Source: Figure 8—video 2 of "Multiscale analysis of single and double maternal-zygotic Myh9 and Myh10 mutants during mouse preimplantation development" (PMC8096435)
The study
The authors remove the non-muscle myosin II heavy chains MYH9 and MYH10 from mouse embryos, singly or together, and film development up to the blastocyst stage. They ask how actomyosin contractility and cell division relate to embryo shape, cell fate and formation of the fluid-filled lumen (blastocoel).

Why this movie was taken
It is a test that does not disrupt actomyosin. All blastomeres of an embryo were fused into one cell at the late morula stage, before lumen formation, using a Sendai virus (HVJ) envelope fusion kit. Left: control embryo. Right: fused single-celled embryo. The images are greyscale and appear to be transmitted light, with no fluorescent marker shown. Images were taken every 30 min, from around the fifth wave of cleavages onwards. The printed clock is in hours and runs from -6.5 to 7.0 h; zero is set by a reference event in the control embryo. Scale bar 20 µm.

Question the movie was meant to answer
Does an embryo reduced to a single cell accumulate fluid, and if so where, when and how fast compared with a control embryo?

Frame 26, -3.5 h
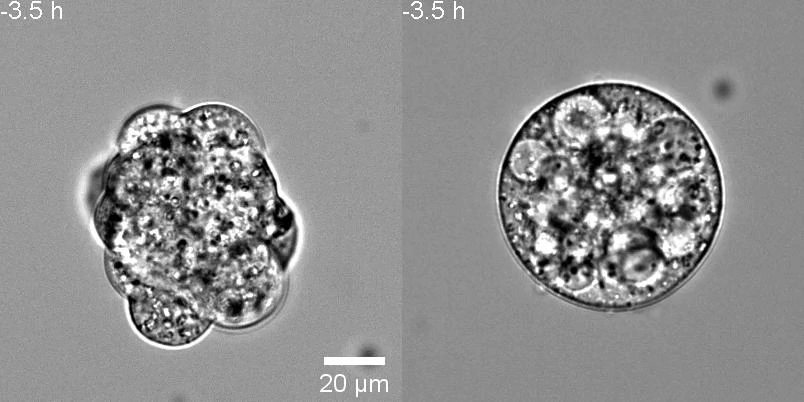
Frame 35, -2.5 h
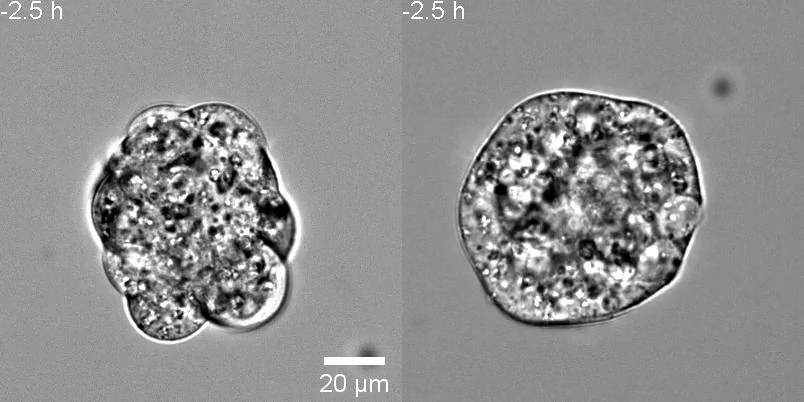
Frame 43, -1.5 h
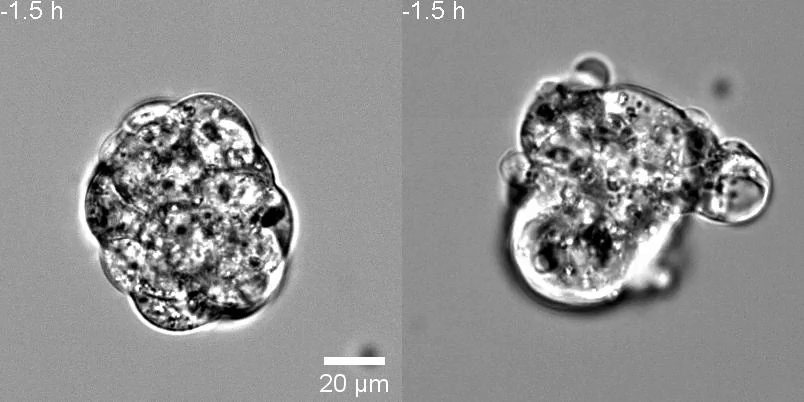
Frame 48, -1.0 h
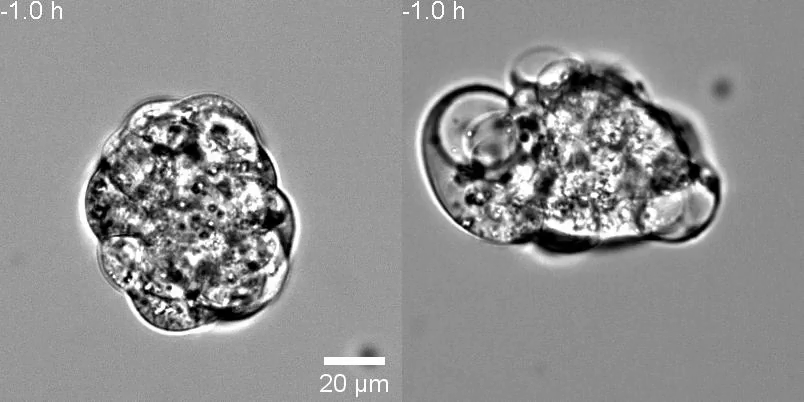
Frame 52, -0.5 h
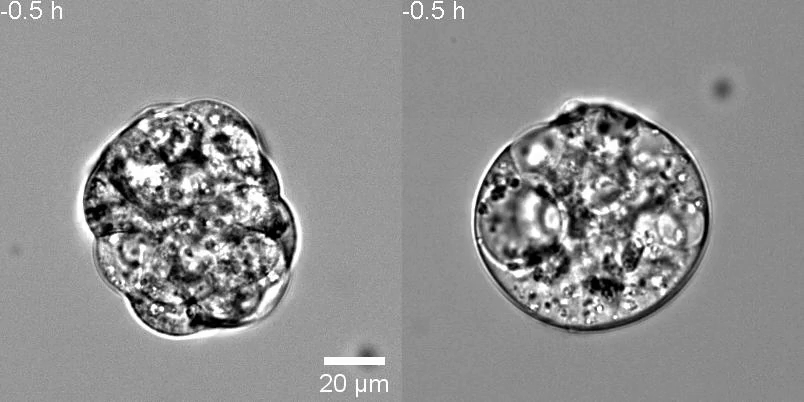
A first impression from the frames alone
One violent contraction and blebbing episode, full recovery, then swelling. Frames: the fused cell is a stable sphere for about 3 h. It turns angular at -3.0 to -2.0 h, is deeply indented with a lobe, narrow-necked bud and several blebs at -1.5 h, is stretched to about 100 µm at -1.0 h, and is a smooth intact sphere at -0.5 h. It does not repeat in the next 7.5 h. Clear whole-cell swelling starts only after recovery. Established: mitotic exit activates cortical contractility, and cytoplasm shared by many nuclei often synchronises their cycles. Inference: many inherited nuclei may have passed through one synchronous mitosis with failed multipolar cytokinesis, and return to interphase may permit swelling. Delayed fusion damage or a calcium-driven contraction could look the same.

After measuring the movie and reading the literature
Fused one-cell mouse embryo convulses, then recovers
In the one film available (1 of 1 embryo), a mouse embryo whose cells had all been fused into one giant cell stayed round for hours, became angular, lobed and blebbed for about two hours, and rounded up again before swelling quickly with fluid; a failed attempt to divide is the likeliest cause, but that is untested.

What is untested comes first: this film has no chromosome, spindle, myosin or calcium marker and shows one fused embryo, so no cause can be established from it.

What is seen is solid. The fused, single-celled embryo sat almost motionless and spherical from -6.5 to -3.5 h. Over five successive images it became angular and 17% larger in projection, then lobed, budded and blebbed (solidity 0.911), then stretched to 105 µm, and by -0.5 h it was round again with 4-5% more estimated volume. The result survives four segmentation thresholds, and the background, dish speck and neighbouring control are steady. It did not recur in the remaining 7.5 h. Two details of the first reading need correction: the first phase is flattening or loss of roundness, not visible contraction, and vacuoles and slow growth are present beforehand. Rapid growth follows, about 238 against 30 µm²/h.

I favour a failed division of a cell carrying many nuclei, at about 50%. In myosin mutants, nuclei vanish and furrows form and regress; I counted 4 such events in 3 of 4 other movies. The control is in its fifth cleavage wave before the episode, and one fixed fused embryo has oversized nuclei by eye. Against this, none of those 4 events shows blebs or several lobes, the angular start is not mitotic rounding, and the texture test was inconclusive; even in the mutant it clearly detected one of two mitoses. Instability of a giant cortex in interphase remains a serious rival, although fused 16-cell-stage blastomeres have normal tension and ordinary waves. Fusion damage is less likely about eight hours after fusion.

Return to interphase as a permit for swelling is not supported. A lumen followed the mutant's second failed cleavage by about two hours, but not its first, and in another mutant the lumen opened with nuclei visible, well before they next vanished. The control's lumen also starts at the same time.

The paper publishes the movie, yet the passages I read do not mention the episode and its figure jumps from -11 to 0 h. It does report cleavage attempts in single-celled mutants, the nearest known result. What remains new is the description of one violent, reversible episode in one fused wild-type embryo: a probable new case of a known kind. Filming several fused embryos with a chromatin marker every few minutes, with and without blocking mitotic entry, would decide it.

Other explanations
1. Interphase loss of cortical stability or hypercontractility in a giant cell, about 25%. For: angular phase and blebs need no chromosomes. Against: fusions of two, four or eight 16-cell-stage blastomeres keep indistinguishable surface tension and ordinary waves (PMC8982894); this cell was calm for hours first.
2. Delayed fusion damage, calcium-driven contraction or osmotic stress, about 18%. For: single unmarked case, vacuolated cell. Against: the figure shows it round at -11 h 'shortly after fusion', so onset is about 8 h later; fusion completes about 30 min after treatment; full recovery and control-like growth.
3. Late or incomplete fusion, with a remaining blastomere, under 5%. Against: single smooth outline for 3 h; the granular interior prevents full exclusion.
4. Focus, handling, splice or swapped cell, under 3%. Against: fixed background and speck, unaffected control, five consecutive images, threshold-robust.

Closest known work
PMC8096435 (source, opened): nearest. Same: one-cell embryo with transient failed cleavage attempts and later swelling. Differs: attempts are described for myosin mutants only; no episode described for the fused wild-type embryo. What is left as new is a description of one strong, reversible, multi-lobed episode in one fused wild-type embryo; its cause is open.
PMC8982894 (opened, passages): fused 16-cell-stage mouse blastomeres show periodic waves with unchanged period and tension; waves pause in mitosis. Differs: short imaging, dividing cells excluded.
PMC9016623 (opened, passages): multinucleate Dictyostelium divide synchronously with several unilateral furrows, some regressing. Same proposed mechanism, different organism and labels.
PMC12800424 (opened, passages): haploid or double-sized mouse embryos fail cytokinesis. Differs: early stage and lowered DNA-to-cytoplasm ratio, which fusion of whole cells should not lower (inference).
PMC3515590 (not opened, abstract only): laser-fused blastomeres keep dividing.

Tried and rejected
Splice, drift, display or threshold artefact: rejected. Texture as a nuclear-breakdown test: inconclusive here, and clear for only 1 of 2 mutant mitoses. Swelling gated by mitotic exit: rejected as a requirement. Acute fusion shock: unlikely at about 8 h delay. My earlier argument that the episode outlasts mutant attempts is withdrawn: the mutant's first attempt lasts about 4 h. My earlier contrast with 'one shallow furrow' is also withdrawn: the mutant's first furrow is deep. Literature searches for a division-like convulsion in a fused morula found no match. Speck tracking discarded.

